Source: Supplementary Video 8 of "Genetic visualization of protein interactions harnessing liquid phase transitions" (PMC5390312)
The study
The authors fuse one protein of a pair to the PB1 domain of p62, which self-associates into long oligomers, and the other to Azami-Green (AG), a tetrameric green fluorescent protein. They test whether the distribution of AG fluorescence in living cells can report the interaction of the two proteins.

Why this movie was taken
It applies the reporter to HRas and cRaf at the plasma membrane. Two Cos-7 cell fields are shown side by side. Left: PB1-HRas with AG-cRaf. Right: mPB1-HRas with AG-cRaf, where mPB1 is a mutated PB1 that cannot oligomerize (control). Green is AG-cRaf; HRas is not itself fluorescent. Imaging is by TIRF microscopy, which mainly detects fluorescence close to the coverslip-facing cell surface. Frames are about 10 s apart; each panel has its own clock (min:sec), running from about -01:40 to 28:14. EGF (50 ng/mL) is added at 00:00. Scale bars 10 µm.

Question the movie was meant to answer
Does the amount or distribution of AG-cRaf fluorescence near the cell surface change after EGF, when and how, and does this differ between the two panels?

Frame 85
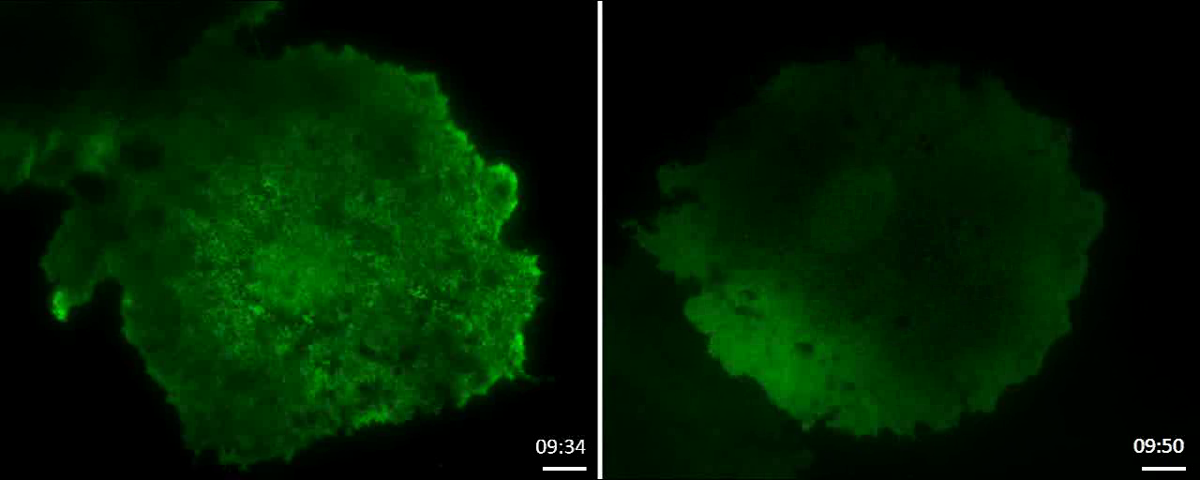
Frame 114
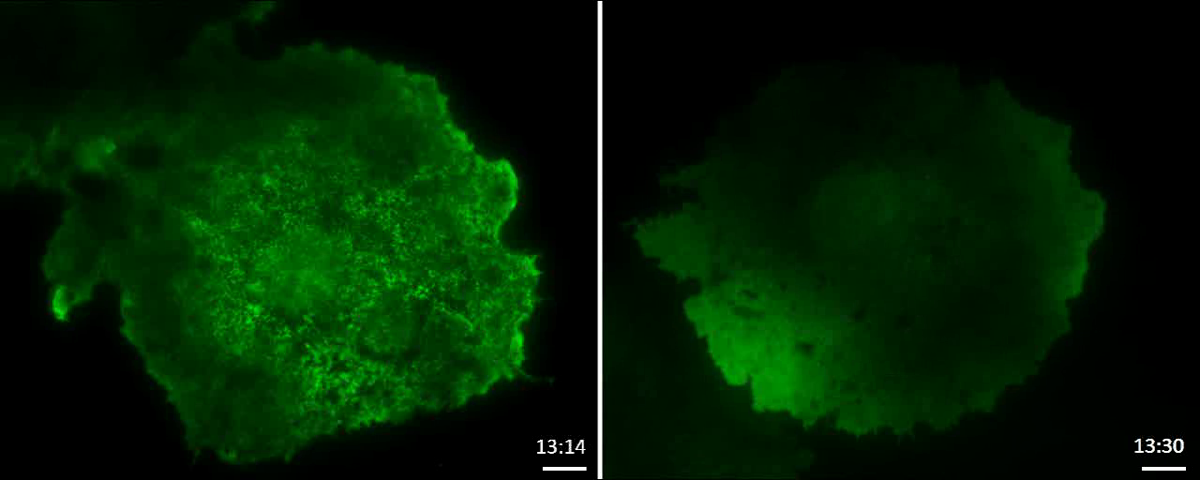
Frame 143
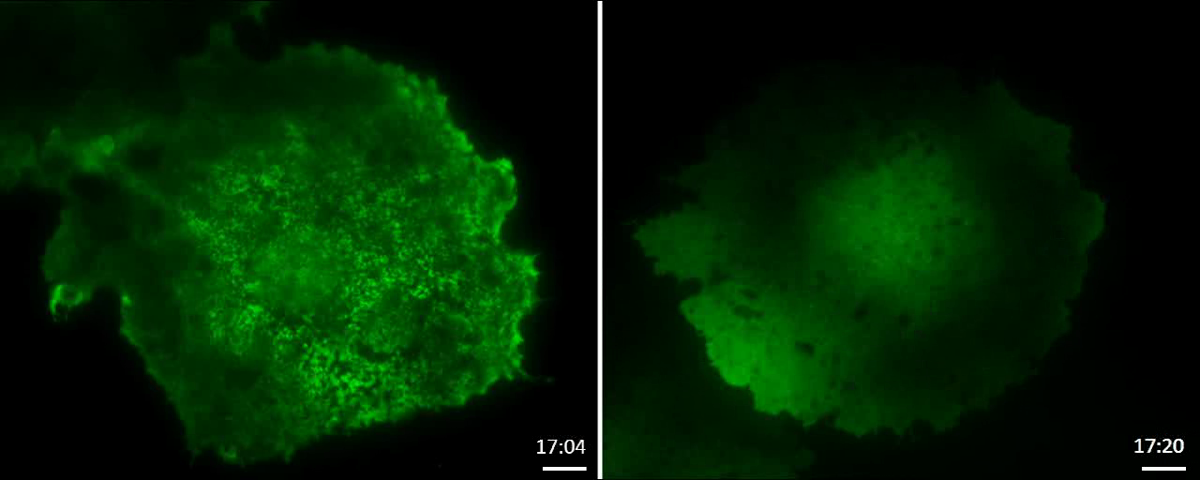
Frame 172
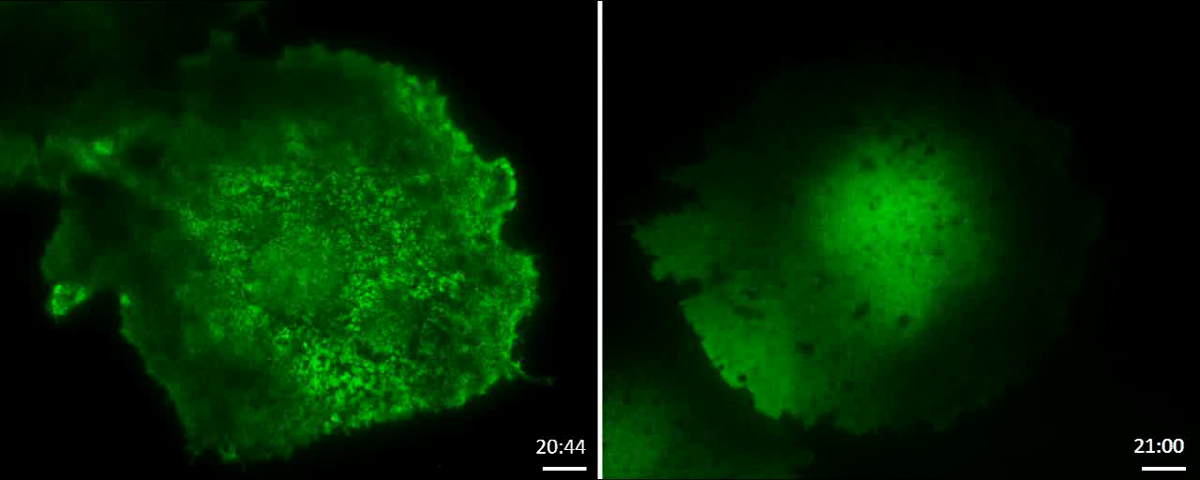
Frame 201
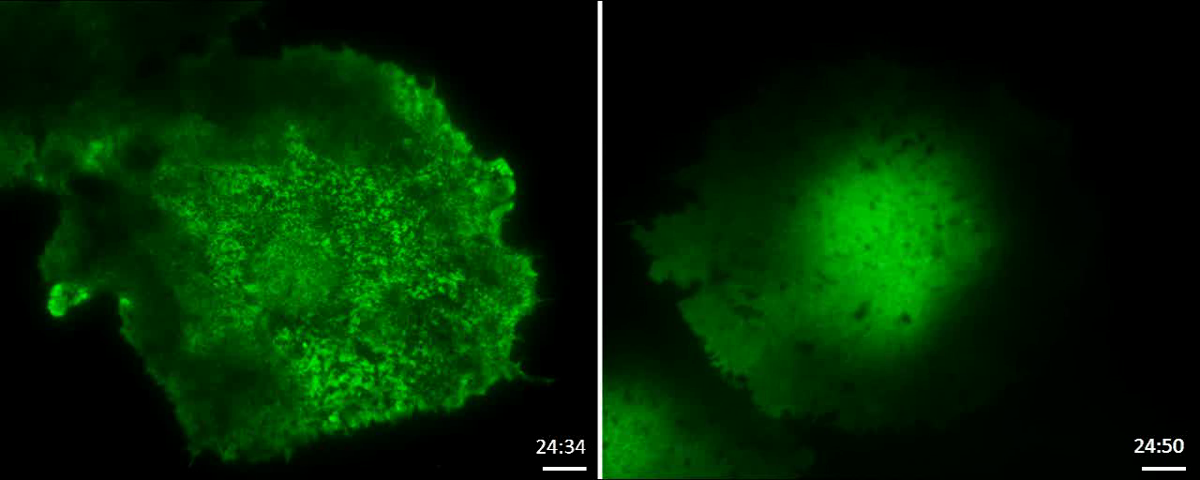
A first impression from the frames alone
Clusters keep accumulating and never disassemble over 28 min, with fast then slow growth. Seen: puncta roughly double between 9:34 and 13:14, gain slowly afterwards, and persist to 28:14 with no dissolution. Established: in HeLa and fibroblast lysates EGF-driven Ras-GTP peaks near 5 min and has largely reverted by 15-20 min [PMC4746934]. Inference: the PB1-AG network may act as a memory device that retains cRaf, or shields HRas-GTP from GAPs, after the input falls. HRas may instead stay active in this cell. Either would make cluster onset informative but cluster loss a poor readout of signalling.

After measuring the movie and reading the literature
Ras–Raf reporter clusters keep growing for 28 minutes
In the one cell filmed, membrane clusters of an engineered Ras–Raf interaction reporter keep growing for 28 minutes after EGF with no net loss; the paper's own figure shows this growth, and a known but here untested cause is that the reporter's four-armed Raf fragment holds on to active Ras.

What caused the persistence cannot be settled from this movie: no inhibitor, bleaching or independent Ras readout exists for this cell. What can be checked is the persistence itself, in one PB1-HRas cell and one mPB1 control.

When EGF activates Ras in starved HeLa or fibroblast cultures, the active form largely reverts within 15–20 minutes. In the PB1-HRas cell the reporter clusters do not. Contrast rises from 3.8 before EGF to 7.2, 10.0 and 15.7 at 9:34, 13:14 and 28:14, without saturation or appreciable drift. The details need trimming. The gain from 9:34 to 13:14 is 1.3–1.5-fold, not a doubling. Growth slows to roughly half its peak rate but does not stop, and 14 of 49 growing tiles do not slow. Persistence belongs to the population: 9% of strong spots lose over half their local contrast, contrast at exact spot positions falls from 19.3 to 13.8, and the pattern rearranges. The mPB1 cell forms no clusters, although its absolute contrast and thresholded objects rise with brightness; only brightness-corrected contrast is flat.

The reporter chemistry can come apart. Puncta vanish within about three minutes of nutlin, and EGF-induced ERK2 puncta rise and then fall in both ERK2 movies, with a later second rise in one. Those pairs are cytosolic, so this weakens 'network memory' without excluding it at the membrane. The KRas movie shows no fall but ends at 10:29, so late persistence repeats in none of the movies opened.

The Methods suggest an ordinary account. 'cRaf' is only residues 51–131, the Ras-binding domain, on a tetrameric fluorophore. Oligomerised c-Raf binding domains sequester active Ras, including in COS-7 (PMC3898410), and the domain is used in lysates to stop GAP-driven hydrolysis. With EGF still present and Ras loading still high, shielding predicts continued accumulation. I put this at about 50%, as inference. Two results speak against making it stronger: a weakened trivalent probe resolves Ras signal duration in HeLa, and RBD-KRAS FRET sensors decline after the same EGF dose. Truly sustained HRas activity, about 25%, remains open.

The paper's Fig. 5d shows this cell with larger clusters at 30 than at 15 minutes. It plots no curve and does not discuss the lack of loss. What is left as new is the growth curve. The reader's caution, that cluster loss here is an unproven readout of signal ending, is reasonable; neither the shielding nor the memory explanation has been tested.

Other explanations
1. HRas stays GTP-loaded in this Cos-7 cell regardless of the reporter (about 25%). For: 50 ng/mL EGF left on, 10% FBS medium for EGF imaging, overexpressed HRas; the transient time course comes from serum-starved HeLa/MEF at 10 ng/mL. Against: RBD-KRAS FRET in HeLa peaks near 10 min at 50 ng/mL and declines. Test needed: independent Ras-GTP sensor; not possible here.
2. PB1-AG network memory: condensate holds cRaf after Ras-GTP falls (about 10%). Against: nutlin takes puncta from 10-11 to 0-1 by about 3 min (Video 3), and ERK2 puncta under EGF rise and fall in 2 of 2 movies, about 143 to 14 (Video 10, with a second rise to 83 at the end) and about 59 to 13 (Video 11, back to 29 at the end). These pairs are cytosolic and ERK2 is on mAG1, so a membrane-specific memory is not excluded. Total footprint signal still rises (8.0 to 12.6 million units), which is gain, not mere retention. Test needed: EGFR block and FRAP.
3. Focus/TIRF drift or cell settling as main cause (about 10%). Against: contrast divided by local brightness doubles, 0.071 to 0.147, while large mPB1 brightness swings (17 to 60) do not raise it. For: absolute contrast and thresholded objects do rise in the mPB1 cell, and total signal rises in both, so drift may add to mean intensity.
4. Coarsening of a fixed membrane pool (about 5%). Against: dilute and dense levels both rise (p20 40.9 to 66.0; p95 91 to 156). It may contribute to larger objects and to the rearrangement of spots.

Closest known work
Nearest: PMC5390312 (source, opened), whose Fig. 5d already displays larger clusters at 30 than 15 min. Left as new: only the growth curve.
Nearest for mechanism: PMC3898410 (opened): oligomerised c-Raf RBDs trap Ras-GTP by avidity, including in COS-7. Differs: no PB1, clusters or EGF time course.
PMC4746934 (opened): EGF Ras-GTP is transient while exchange stays high; RBD quenches GAP hydrolysis in lysates. Differs: HeLa/MEF, starved, 10 ng/mL.
PMC13104123 (opened): says earlier reporters, citing PMC6331645 and Weeks 2022 (neither opened), often showed sustained RAF-KRAS signals after EGF, whereas its FRET sensors decline. Differs: KRAS, no condensate.
PMC2916832 (opened in passages): BiFC-stabilised H-Ras/Gal-1 prolongs H-Ras.GTP immobilisation. Differs: BiFC, no EGF-driven synthetic clusters.
PMC9593252 (opened in passages): NRas/BRAF co-clusters assemble and disassemble in about 1 min; contrast case.
PMC9181613 (abstract only): EGFR/Grb2 condensate upstream of Ras.

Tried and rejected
Fixed-threshold object count: flattens through merging and depends on threshold. Frame-by-frame kinetics: stepped by an 18-frame compression refresh. Spot survival at fixed positions: chance 62%, while exact-position contrast falls, so it cannot prove individual persistence. Correlation length: half-width falls 4.6 to 3.2 px as fine structure displaces broad background, so no coarsening exponent. mPB1 cell as a recruitment baseline: brightness jumps near EGF and wanders. Positive controls for detecting loss: nutlin and two ERK2 movies, all three detected.

